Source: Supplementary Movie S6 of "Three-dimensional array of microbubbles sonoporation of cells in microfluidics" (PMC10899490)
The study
The authors trap air microbubbles (about 65 µm across) in small cavities in the side walls and top of a PDMS microchannel, drive them with a 97.5 kHz ultrasound transducer, and test how this affects suspended human 293T cells.

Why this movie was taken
To view cells close to the two kinds of microbubble. Left panel: a top microbubble, outlined by a dashed closed curve. Right panel: a side wall microbubble, outlined by a dashed dome; the dashed lines beside it presumably mark the wall. Red is probably propidium iodide, which enters cells with permeable membranes and binds DNA and RNA; the movie itself does not name the dye. The green live-cell dye used in the study (FDA) does not appear in the frames supplied. Scale bar 20 µm. No clock is printed; the frame interval, drive voltage and moment of switching on ultrasound are not stated.

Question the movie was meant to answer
How do cells near the top and side wall microbubbles behave over time, and does their red signal change?

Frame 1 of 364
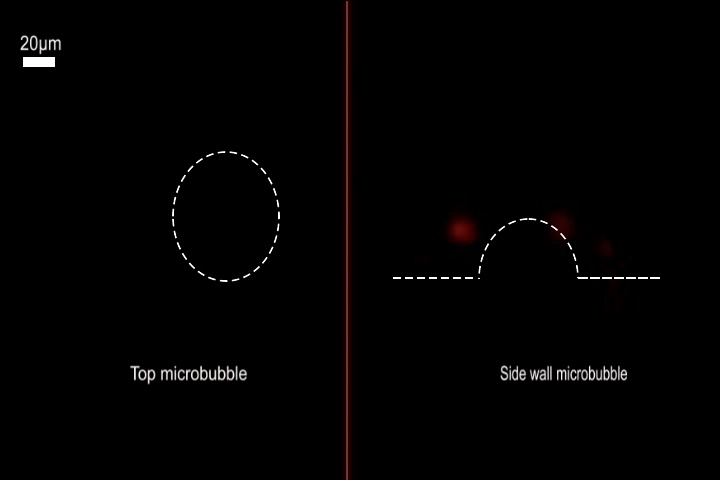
Suspended 293T cells, human kidney-derived cells rounded up without a substrate, share a microchannel with air bubbles held in wall cavities. Each cell's lipid bilayer, braced by cortical actin, normally keeps out propidium iodide, probably the dye imaged here. If the membrane is breached, the dye enters, binds RNA and DNA and fluoresces much more strongly. In other work, a bubble driven by ultrasound pulsates and sets up microstreaming, whose shear can open pores in nearby membranes. Small pores can reseal within seconds to minutes as calcium entry triggers membrane repair, while larger damage kills the cell. The experiment asks whether cells near top and side wall bubbles are moved and made permeable.

At the start, a few probably permeable cells already lie by the side wall bubble: one strongly labelled body, roughly the size of a cell or its nucleus, just off one flank, a dimmer one at the opposite edge of the bubble, and a fainter one beyond it. The dimmer ones may hold less dye or sit out of focus. They could have died during handling or been permeabilised earlier; one frame cannot tell. No labelled cell shows at the top bubble, but intact cells would be invisible in this channel, so cells may still be present there.

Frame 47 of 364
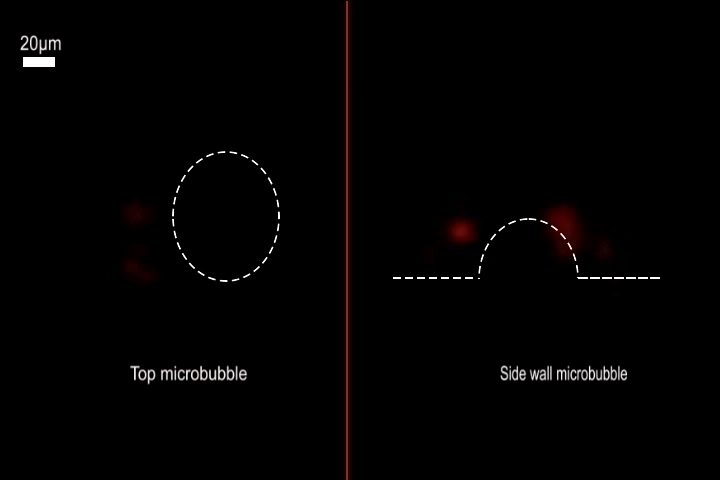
Cells beside both bubbles are probably becoming permeable and accumulating propidium iodide. At the side wall bubble, signal on the initially dim flank strengthens gradually and spreads down along the bubble's edge to about 30 µm. That is longer than one rounded 293T cell, so a neighbouring cell has probably begun to label too. A gradual rise in place fits dye leaking through membrane pores and binding RNA and DNA, although cells drifting into focus could look similar. The strongly labelled cell on the other flank neither moves nor brightens clearly, which argues against a general rise in illumination; its binding sites may already be largely filled.

Near the top bubble, faint patches emerge late, roughly 20 µm outside its edge. Intact cells already there may have just taken up enough dye to become detectable, or labelled cells may have arrived. Bubble-driven shear could explain the uptake, but the ultrasound timing is unknown.

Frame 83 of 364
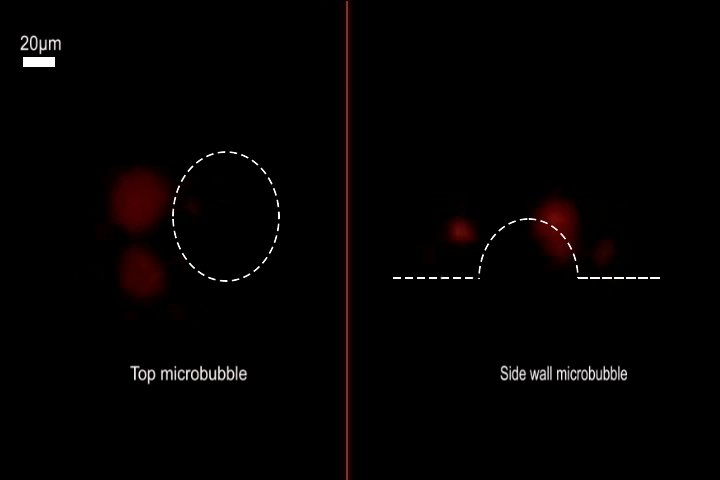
The cells beside the top bubble now become strongly labelled, but at first they flicker rather than brighten steadily. The upper body appears strongly first while the lower one almost vanishes; a few frames later the lower one jumps to nearly its full signal as the upper one halves; only then do both stay visible. Bound propidium iodide would not leave and return this fast, so these early swings probably come from cells tumbling or passing through focus, or from faint signal lost in image compression. They give no reliable order of membrane failure.

After that the upper body more than doubles its signal and ends larger, almost touching the bubble's edge, while the lower one changes little. This slower gain close to where each first appeared fits dye entering resident cells, though a rise into focus remains possible.

The labelled bodies span roughly 30 to 37 µm, about twice a typical rounded 293T cell, so each is probably a small cluster or a defocused cell; the growing outline need not mean swelling.

At the side wall bubble, the flank cells nearly double their signal while the originally bright cell stays put at constant brightness. That is consistent with continued dye uptake there and argues against brighter illumination.

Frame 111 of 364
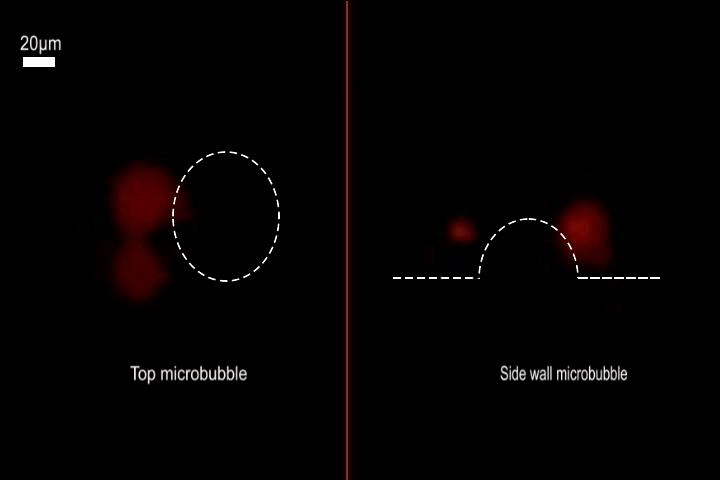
The labelled cells are now being moved while they go on gaining signal. At the side wall bubble, the flank cells waver around one spot for most of the interval, then abruptly shift about 15 µm outward and slightly toward the wall, overlapping the fainter cell that lay beyond them. The strongly labelled cell on the opposite flank stays put, which rules out a shift of the whole view and suggests that it is stuck or in slower fluid. Microstreaming or acoustic radiation force from the bubble could push suspended cells this way, though a change in channel flow could too.

Beside the top bubble, the lower body swings about 5 µm toward the bubble and back while the upper one holds its place, and the two end up touching. This fits loose cells held in a local circulating flow, but does not prove it. Propidium iodide signal here has not levelled off: the pair's total rises by roughly half, in steps shared by both bodies, so dye is probably still entering, although a change in focus could add to it. The flank group also gains about a third while the fixed cell stays constant; its late broadening reflects overlap as well, so it is weaker evidence for uptake.

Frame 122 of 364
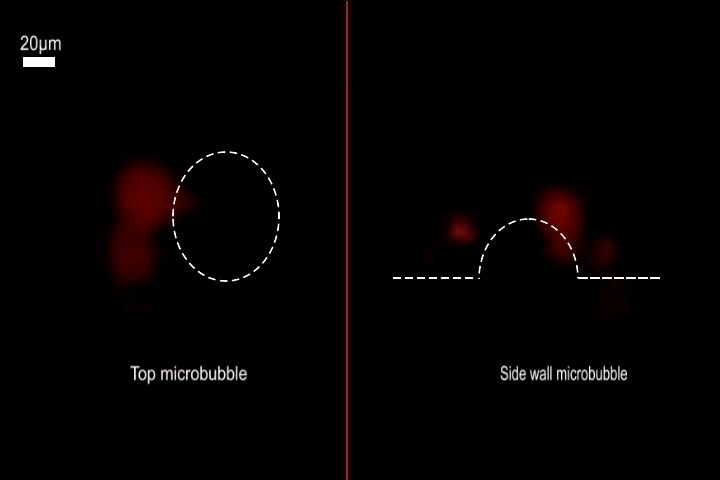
The labelled cells at the side wall bubble are being pulled back as readily as they were pushed out, so they are probably still loosely held near the bubble. The flank cells linger at first, then stretch out along the bubble's shoulder and separate, the main body returning about 15 µm toward the bubble while the fainter cell is left behind near the wall. That separation supports the earlier reading that the broad flank signal was overlap rather than new propidium iodide uptake. The return makes a steady push by channel flow less likely; recirculating microstreaming or a fluctuating attraction to the bubble fits better, although back-and-forth channel flow remains possible. The strongly labelled cell on the opposite flank again stays put.

Beside the top bubble, the lower body moves roughly 10 µm toward the upper one and overlaps it, as loosely held cells gathering together would. Neither site shows a clear rise in total dye, so this phase is mainly rearrangement of cells already permeable.

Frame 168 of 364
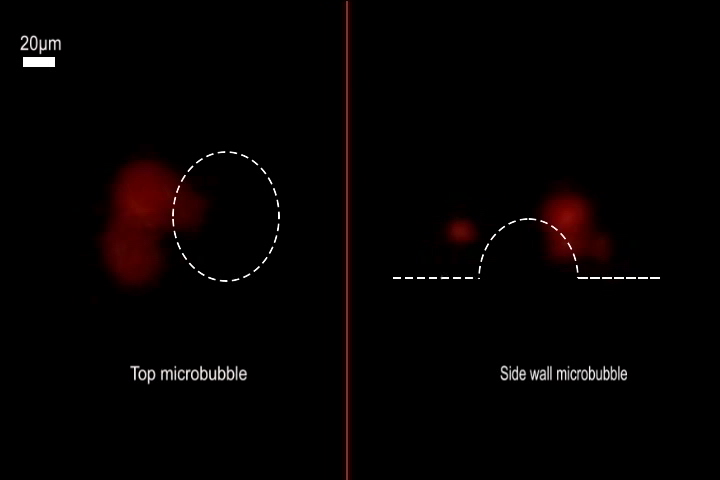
The permeable cells are now staying gathered beside both bubbles, jostling rather than dispersing. At the side wall bubble, the flank cells ride about 10 µm up onto the bubble's crest by the middle of the interval and then swing back as far or further; late on, the main body settles slightly outward and the fainter outer cell edges inward, closing the gap between them. These opposed movements are hard to explain by uniform channel flow and fit local streaming or attraction better. The opposite cell remains fixed.

Beside the top bubble, the two bodies stay in contact while the lower one broadens to about 40 µm and the pair's signal rises modestly. More propidium iodide uptake could contribute, but rotation or defocus could do the same, and swelling cannot be concluded. A dimmer lobe repeatedly appears and fades at the bubble's edge, finally reaching about 20 µm inside its outline, and a second, fainter patch flickers lower along the same edge. These are probably further labelled cells, or parts of the cluster, moving beneath the ceiling bubble and through focus; their reversibility argues against steady dye entry.

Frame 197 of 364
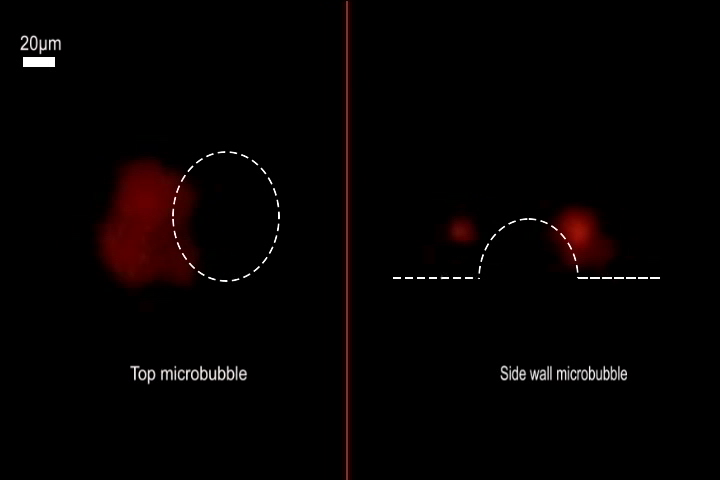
The permeable cells are now repacking into tighter clusters, and the top bubble's group probably contains more cells than its two main bodies suggested. There, the dim lobe under the upper rim shrinks while the faint propidium iodide signal lower along the same edge returns. Both spots are briefly visible together, so one small cell sliding down does not easily explain them. The lower one then persists and strengthens as it joins the cluster, unlike its earlier flickers, and the cluster's total signal rises by about a third. A further cell may be taking up dye, or an already labelled cell may be rolling into focus. The upper body's core brightens and softens in turn, which fits rotation or defocus better than resealing, since resealing would not quickly release bound dye.

At the side wall bubble, the flank cells part from the outer cell, string out along the shoulder, then regroup roughly 10 µm outward and toward the wall. Such rolling fits local streaming. Their brighter, smaller core comes without a gain in total signal, so it probably reflects overlap or focus, not new uptake. The opposite cell stays fixed.

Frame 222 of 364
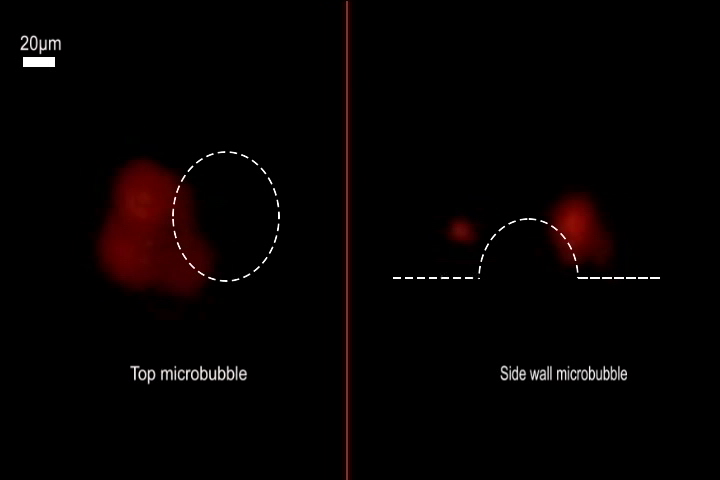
A third permeable cell, or small group of cells, is probably now established in the top bubble's cluster. Its lobe at the lower bubble edge first pulls back slightly, then pushes inward about 15 µm in the middle of the interval and holds there, ending roughly 10 µm beyond its starting edge. The retreat before the advance points to a labelled cell rolling or being drawn beneath the bubble. Further propidium iodide binding could add to its signal, but membrane leakage alone would not explain the reversal. The upper body regains a brighter core while staying in place, which supports rotation or refocusing as the cause of its earlier dimming.

At the side wall bubble, the flank cells rock by only a few micrometres over the shoulder and remain in contact with the outer cell, while the opposite cell stays fixed. Local streaming or attraction could hold these cells together, though adhesion between them could contribute. Neither cluster disperses, and no clear new uptake shows at the side wall.

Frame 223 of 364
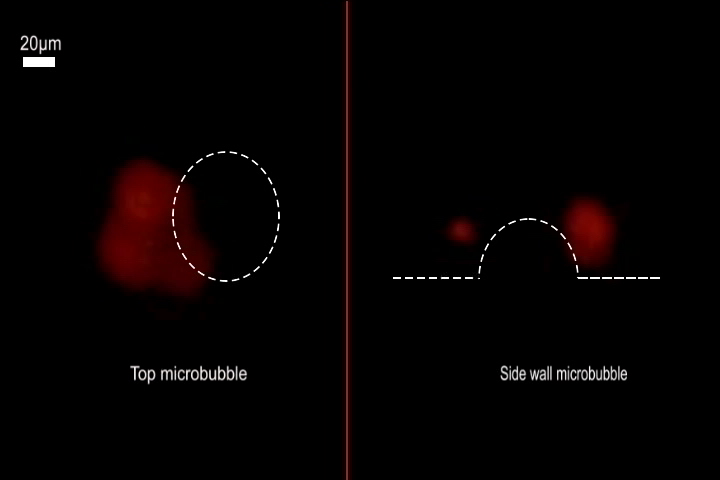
The permeable flank cells at the side wall bubble are abruptly pushed off its shoulder, covering roughly 9 µm outward and slightly toward the wall between two successive recorded images. The main body closes over the position of the outer cell, so the pair now reads as one compact oval about 40 by 45 µm, still larger than one rounded 293T cell. So sudden a jump points to passive transport rather than cell crawling, and the merged outline to overlap rather than swelling. Propidium iodide signal is redistributed and its core slightly softer, with no sign of fresh uptake.

A brief change in local streaming or radiation force could cause this, as could a channel-flow pulse. Each panel is renewed only every three or four frames, so the real movement may have been slower than one frame step suggests. The opposite cell remains fixed, so the view has not shifted. The top bubble's panel is not renewed in this step, so its unchanged cluster says nothing about whether the force is local.

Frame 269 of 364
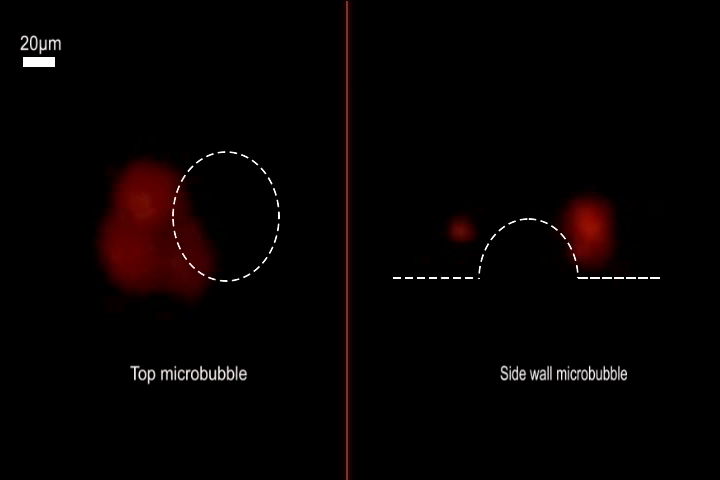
The permeable cells are now largely held in place: the side wall flank cells keep the position they jumped to and neither return nor drift away. Their outline narrows slightly, then widens again, while the core brightens early and stays brighter than just after the jump. The fixed opposite cell does not brighten, so illumination has not risen. Further propidium iodide binding could contribute, but tighter overlap or a return to focus probably explains much of this.

Faint bodies, the clearest about 15 µm wide like one rounded 293T cell, show briefly in the open channel. One slightly smaller body hangs just outside the retained group, whose near corner draws out toward it; it may be a piece leaving the group or a cell sweeping past. Another later appears within the bubble's outline. Each is gone within a few frames, as expected of weakly labelled cells passing through or crossing focus rather than taking up dye in place; whether they are the same cell is unknown.

Beside the top bubble, the cluster shifts only slightly at its inner edge, and its total signal rises only a little. Retention could reflect trapping, adhesion between cells or weak flow.

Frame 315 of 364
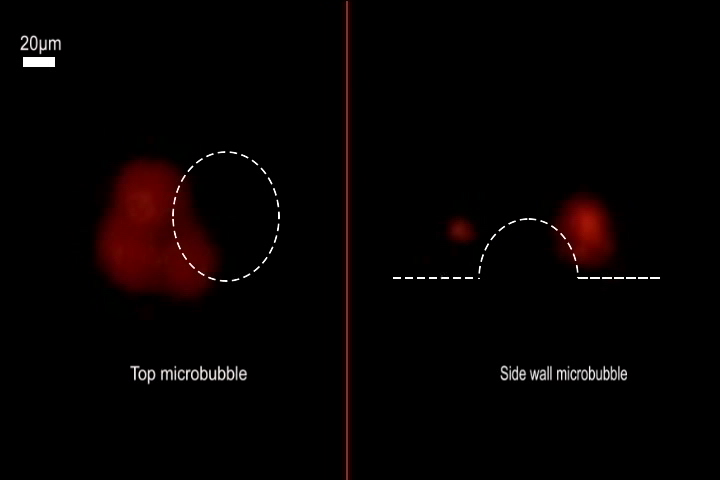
The permeable cells beside the side wall bubble are still reshuffling without escaping. The flank group's core sharpens and brightens for most of the interval, while a dim lobe emerges from its bubble-facing side. The lobe reaches about 15 µm across the bubble's edge, then folds back into a rounder, softer-cored outline. This sequence fits a weakly labelled or defocused cell rolling around a brighter neighbour. Membrane blebbing is possible, but the lobe's cell-like size and its withdrawal make it less likely. The core's later softening also favours focus or overlap over steady propidium iodide uptake, since bound dye should persist. The opposite cell stays fixed.

Faint, probably labelled cells or fragments again appear only briefly in the open channel, so fluid there is probably moving past the retained group. Local streaming, bubble attraction or adhesion could hold it.

Beside the top bubble, the inner lobe advances about 4 µm and becomes more distinct from the upper body, with signal near plateau: a small repacking, not clear new permeabilization.

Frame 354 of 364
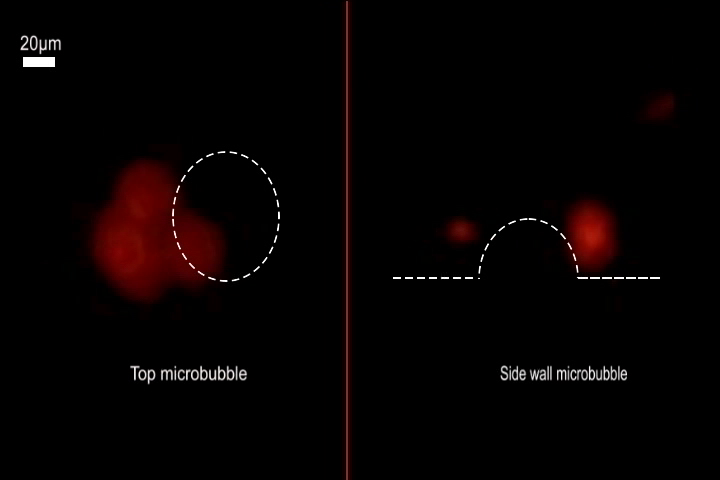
The side wall bubble now appears to lose some labelled material: a body is swept around the retained flank cells and out into the channel. A dim fringe first reappears on the group's bubble-facing side, then vanishes as a bulge forms on its opposite, outer corner. The bulge draws out into a curved streak some 55 µm long, and one recorded image later a separate body lies out in the channel while the group is compact again. The group loses about an eighth of its propidium iodide signal, roughly what the streak carries. A weakly labelled cell carried along a curved streamline and blurred by its own motion fits best; a stretched cell fragment or released nucleic acid is possible. It may have been loosely held or only passing, since the group had brightened by a similar amount just before. The opposite cell stays fixed. Faint bodies then recur about 100 µm away, as one circulating cell or several passing ones would.

Beside the top bubble, the inner lobe rises about 7 µm along the bubble's edge and a few micrometres further beneath it, mostly late, while the lower body swings outward and the upper one edges away. Opposed shifts suit a microstreaming torque on loosely joined cells better than uniform flow. The lower body's brighter core probably reflects focus or overlap, though more dye binding is possible.

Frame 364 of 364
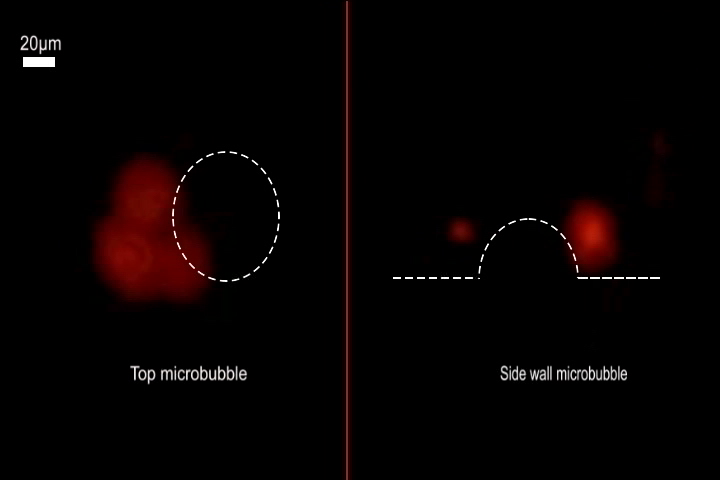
The permeable cells beside the top bubble stay nearly still for most of this interval, then repack between two successive recorded images and hold. The inner lobe drops roughly 8 µm and withdraws about 8 µm from beneath the bubble, reversing its recent advance, while the upper body edges a few micrometres the other way. The lower body's core moves down rather than back, so the cells probably rolled over one another instead of turning as one body. A change in local streaming, or a loose contact suddenly slipping, could do this; the panel is renewed only every few frames, so the true speed is unknown.

At the side wall bubble, the retained cells hold position without clear new propidium iodide uptake, and the opposite cell stays fixed. Labelled bodies still come and go far out in the channel. One looks forked but is cut off by the edge of the recorded area, so it could be a cell doublet, debris or two passing cells. The movie thus ends with permeable cells still gathered at both bubbles, but without showing whether their membranes have resealed.

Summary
Intact 293T membranes keep out propidium iodide, the probable dye here. Once a membrane is breached, the dye enters and brightens on RNA and DNA. In other work, ultrasound-driven bubbles attract cells, spin them and stir the nearby fluid (PMC4814581), and shear at the bubble surface can open pores (PMC6724477).

At frame 1, a few labelled cells already lie beside the side wall bubble and none are visible at the top bubble. By frame 47, the side wall flank cells have brightened and faint bodies have emerged at the top bubble. Two top bodies then flicker in alternation around frames 49 to 55 before both label strongly by frame 83.

From about frame 84, cells rearrange while signal keeps rising. The flank cells move out and back by frame 122, then jump outward at frame 223 and stay. A third lobe joins the top cluster by frame 197, and the cluster repacks abruptly at frame 362. Around frames 320 to 328 a labelled body streams away from the side wall group into the channel. One side wall cell never moves. Most labelled cells remain gathered, held by streaming, attraction or adhesion, which the movie cannot separate.

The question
The movie answers this partly. Near the top bubble, cells go from undetectable (frame 1) to strongly labelled (frame 83), then form a cluster of at least three bodies that shifts but stays beside the bubble (frames 197, 269 and 364); its total signal grows about fourfold between frames 83 and 364. At the side wall bubble, the flank cells brighten strongly up to about frame 168 and slowly afterward, while being pushed, pulled and mostly retained. The opposite cell stays fixed at constant brightness, so brighter illumination does not explain the flank's rise; the top panel has no such reference.

Signal therefore rises at both sites. The cause remains open: ultrasound timing, unexposed controls and a viability signal are missing, and focus or arriving cells could contribute. In a similar side wall device, weakly driven bubbles trapped and rotated cells without visible dye entry (PMC6724477), so capture alone does not show that membranes opened. The panels may not be comparable in gain, so they cannot rank the bubbles.

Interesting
First, the two top bodies alternate when they first appear (frames 49 to 55). Bound dye should not vanish and return within a few images, so tumbling, focus or compression of faint signal probably causes it. I am confident of the alternation, less of its cause. Faster imaging with brightfield and less compression would test this.

Second, the top cluster keeps gaining signal long after its first labelling, mostly up to about frame 222. Slow leakage, unequal exposure of inner and outer cells, or more cells rolling into view could each do this. I am confident of the rise but unsure of the reason. Calcium imaging alongside dye uptake, with focal stacks, would separate these.

Third, most labelled cells stay clustered while one body is swept from the side wall group along a curved path (frames 317 to 328). The flow may trap some cells and carry others past, or damaged cells may adhere through released DNA. I am confident of the departure, but the adhesion idea is speculative. Switching off ultrasound, adding DNase and mapping the flow with tracer beads would test it.

